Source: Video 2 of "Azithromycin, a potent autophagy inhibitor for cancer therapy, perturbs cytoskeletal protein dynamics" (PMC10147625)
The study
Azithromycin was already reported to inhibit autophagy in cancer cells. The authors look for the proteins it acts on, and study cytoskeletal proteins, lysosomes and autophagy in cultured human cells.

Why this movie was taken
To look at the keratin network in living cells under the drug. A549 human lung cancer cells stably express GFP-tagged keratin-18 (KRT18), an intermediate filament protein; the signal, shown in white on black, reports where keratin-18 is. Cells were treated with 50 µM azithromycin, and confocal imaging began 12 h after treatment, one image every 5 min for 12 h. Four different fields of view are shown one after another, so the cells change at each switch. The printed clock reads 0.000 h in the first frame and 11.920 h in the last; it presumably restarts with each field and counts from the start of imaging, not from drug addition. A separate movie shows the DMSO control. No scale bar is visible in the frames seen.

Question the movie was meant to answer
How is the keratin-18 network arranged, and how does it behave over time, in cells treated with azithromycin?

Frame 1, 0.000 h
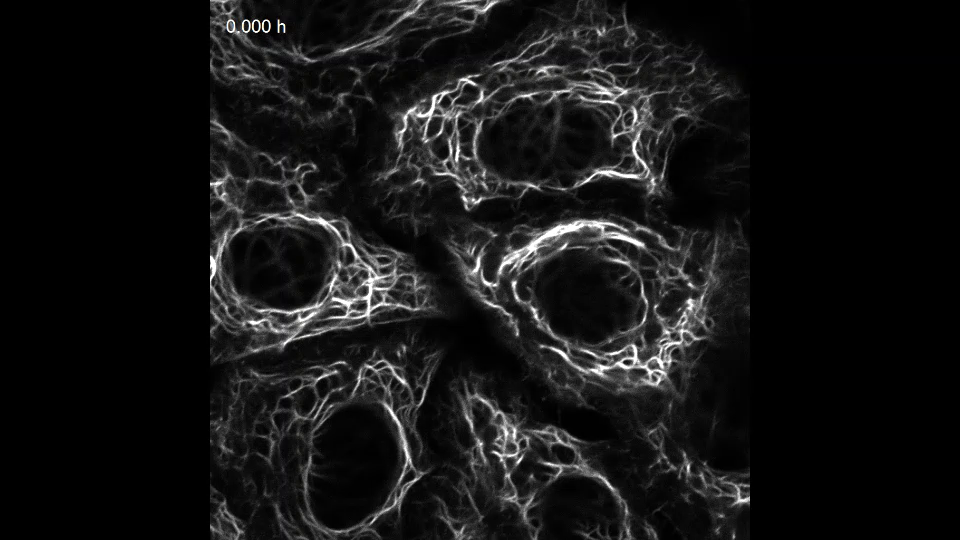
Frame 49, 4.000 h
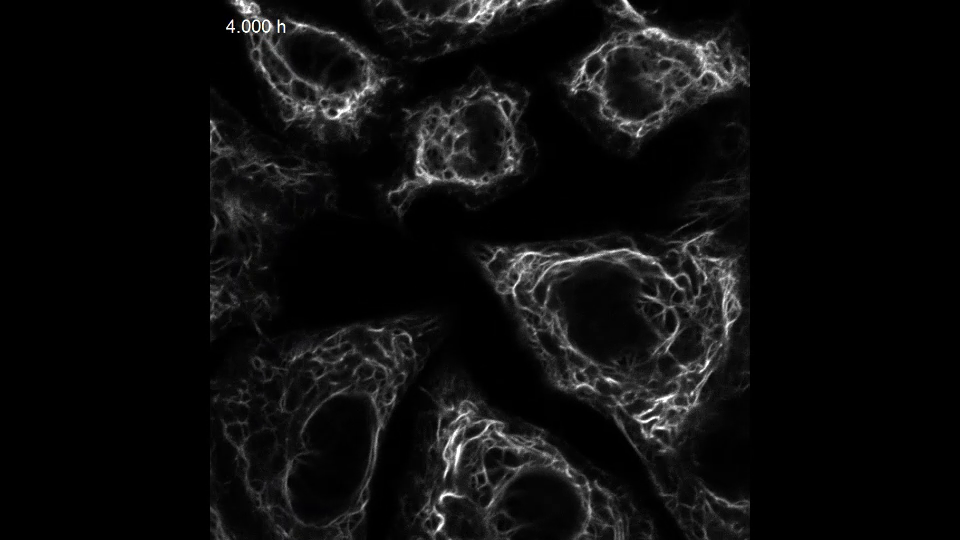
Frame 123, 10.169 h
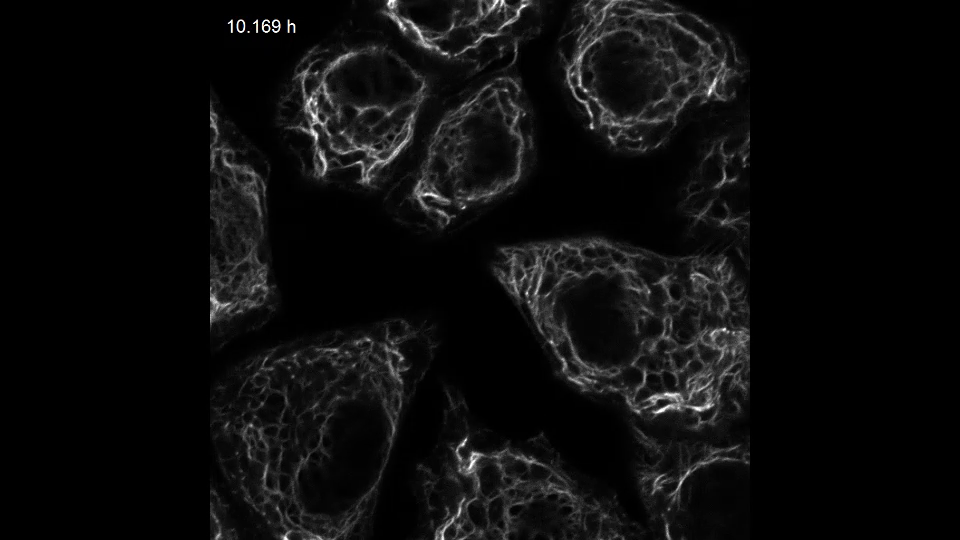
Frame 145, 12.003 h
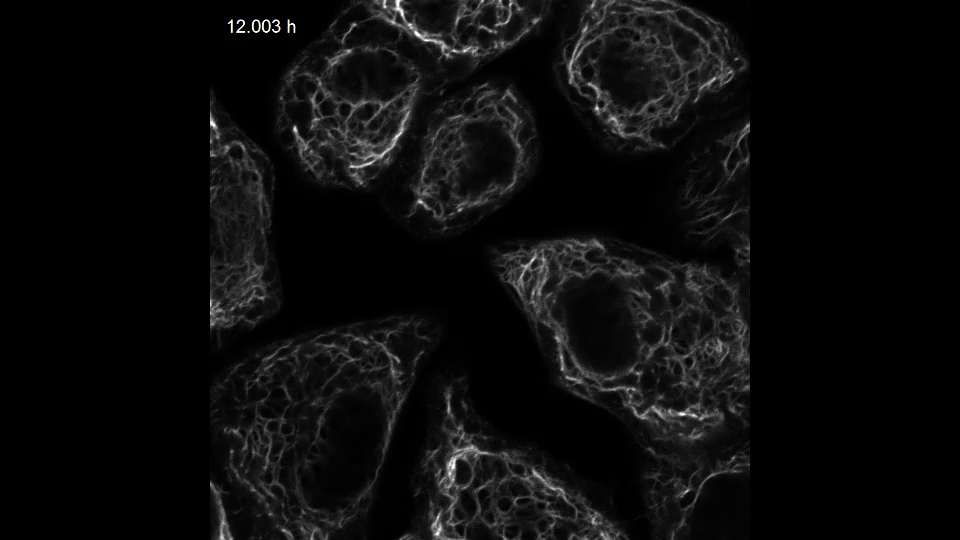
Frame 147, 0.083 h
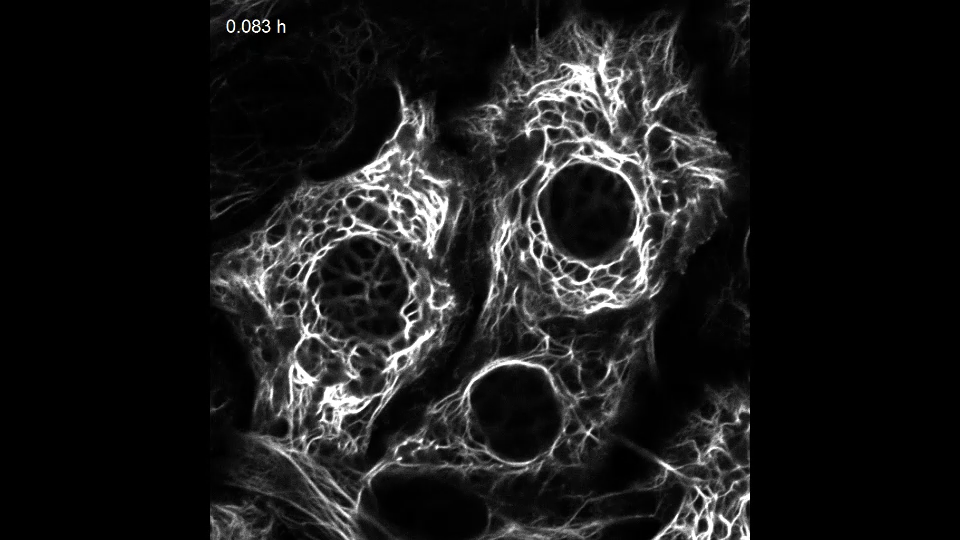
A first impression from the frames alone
Slow interphase keratin movement coexists with a fast mitotic disassembly and reassembly switch. Seen: interphase cages and meshes change slowly, yet dividing cells reduce their cage to dots and regain filaments within about 10–15 minutes of cleavage (about 0.8–1.0 h and 2.7 h in field one; 4.1–5.3 h and about 8.4 h in field two). From the earlier comparison in the notes: patches keep 0.60–0.66 of their pattern over 30 min under the drug, against 0.35–0.44 in DMSO. Known: mitotic keratin solubilisation is attributed to phosphorylation, while interphase inward movement needs actin. Inference: azithromycin may act on transport, actomyosin coupling, cross-linking or cell motility rather than on keratin's ability to disassemble and polymerise. The separation of the two processes is the interesting part, since it narrows where a drug target could lie.

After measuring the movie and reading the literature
Keratin flow slows, yet dividing cells rebuild keratin
In lung cancer cells kept in azithromycin, the keratin skeleton of non-dividing cells flows toward the nucleus more slowly than in control cells, yet all five dividing cells seen under the drug regained keratin filaments, although no control division was available to show whether they did so at normal speed.

Keratin filaments in a resting epithelial cell drift from the edge toward the nucleus. In a dividing cell they dissolve as the cell rounds up and return once it splits. The finding says azithromycin slows the first behaviour without stopping the second. Both are visible, but the control needed for a stronger claim is missing: no completed division was found without drug.

In non-dividing cells, small patches keep a registered correlation of 0.65-0.69 over 30 minutes with drug and 0.37-0.48 without, and move 3-5 against 10-12.5 pixels; four fields against four, no overlap. The gap persists in every brightness and texture bin, although correlation differences narrow in the brightest and coarsest patches. To remove crawling, I measured keratin motion relative to nuclei. Inward flow was 0.05-0.87 pixels per 5 minutes in seven treated cells and 0.59-2.12 in four controls; six of seven treated cells lie below every control and one overlaps. At similar nuclear speed it was 0.2-0.3 against 1.2-1.5. Spread area and focus were not matched, and nuclear centres were hand-placed.

Five dividing cells were seen under the drug and filaments returned in all five; four clearly passed through dots, while a dim fifth kept cage remnants. In the three where furrow and filaments could be timed separately, filaments followed within one or two frames, or 5-10 minutes, and ridge counts were about half restored 10-16 minutes after their minimum. The region holding field-two daughters later looked as steady as other treated cells, but daughters were not tracked individually.

The control movie's one dotted cell turned hazy and vanished, so it offers no baseline, and a moderate mitotic delay could go unseen. The data argue against complete blockage of keratin assembly. They do not choose among reduced actin flow, microtubule effects, swollen lysosomes or cross-linking; no marker, bleach recovery or washout is available. Mitotic dissolution within minutes and actin-dependent interphase transport are already described as distinct (PMC4805305).

The paper reports suppressed movement and thicker filaments, plotting only thickness in Fig. 2i; Fig. S4 concerns tubulin drugs. I found no mention of the dividing cells. What remains new is modest: a nucleus-frame measurement of the slowing and filament return in five of five divisions under the drug. Paired timed divisions, bleach recovery and actin imaging in area-matched cells would decide whether transport is truly separated from assembly.

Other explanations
1. Cells migrate or spread less. As whole-cell motion alone, unlikely (about 15%): gap survives nuclear-frame subtraction and speed bins. As reduced spreading or lamella with less flow, not excluded: spread area was not matched, and keratin flow scales with migration (PMC7067805).
2. Microtubule effect, open (about 25% as main cause). For: paper reports tubulin binding, slower lysosomes and KRT18 changes with tubulin drugs. Against: cells divide, and the paper saw no effect on tubulin polymerisation. Videos 6-7 would only compare phenotypes; not opened.
3. Crowding by swollen lysosomes, plausible (about 25%): enlarged autolysosomes reported; no lysosome marker here.
4. Direct thickening or cross-linking through the KRT18 head, close to the authors' view (about 25%). Against an irreversible version: networks dissolve and re-form.
5. Mitotic keratin recovery is also slowed relative to DMSO: untestable here, about 25%.
6. Imaging artefact, unlikely (about 5%): present in all matched bins, though focus was not matched.
Percentages are inference and not exclusive.

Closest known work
Nearest for the biology: PMC4805305 (opened, passages). Same: keratin disassembles within minutes in dividing cells, reassembles at the end of mitosis, and interphase inward transport is actin-dependent. Differs: no azithromycin.
Nearest for the drug: PMC10147625 (opened). Same movie and same suppressed interphase movement. Differs: no flow measurement found, divisions not discussed.
Left as new: flow measured relative to the nucleus, and filament return in 5 of 5 divisions under the drug.
PMC7067805 (opened, passages): cell-frame inward keratin flow linked to migration; no such drug or mitotic contrast seen.
Abstract or opening only: PMC7924876, PMC7246489, PMC12193469. PMC3160578 could not be opened.

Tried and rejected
Control divisions: a dot-versus-ridge detector that flags drug-treated dot phases was run on Video 1 and its candidates viewed. One DMSO cell has dots from frame 1 to about 17, turns uniformly hazy and fades by 22; no daughters or filaments are seen. Death or lysis is inferred; the cell is partly out of view. Rejected as a baseline. The other candidates looked like interphase cells. The detector did not list every event above threshold, so a missed edge-of-field division is possible.
Brightness, texture, time half, local translation and nuclear motion were tested and do not remove the difference. The first measurement gave no output and was replaced by a check. No physical speeds are given because no scale was read from the movie.

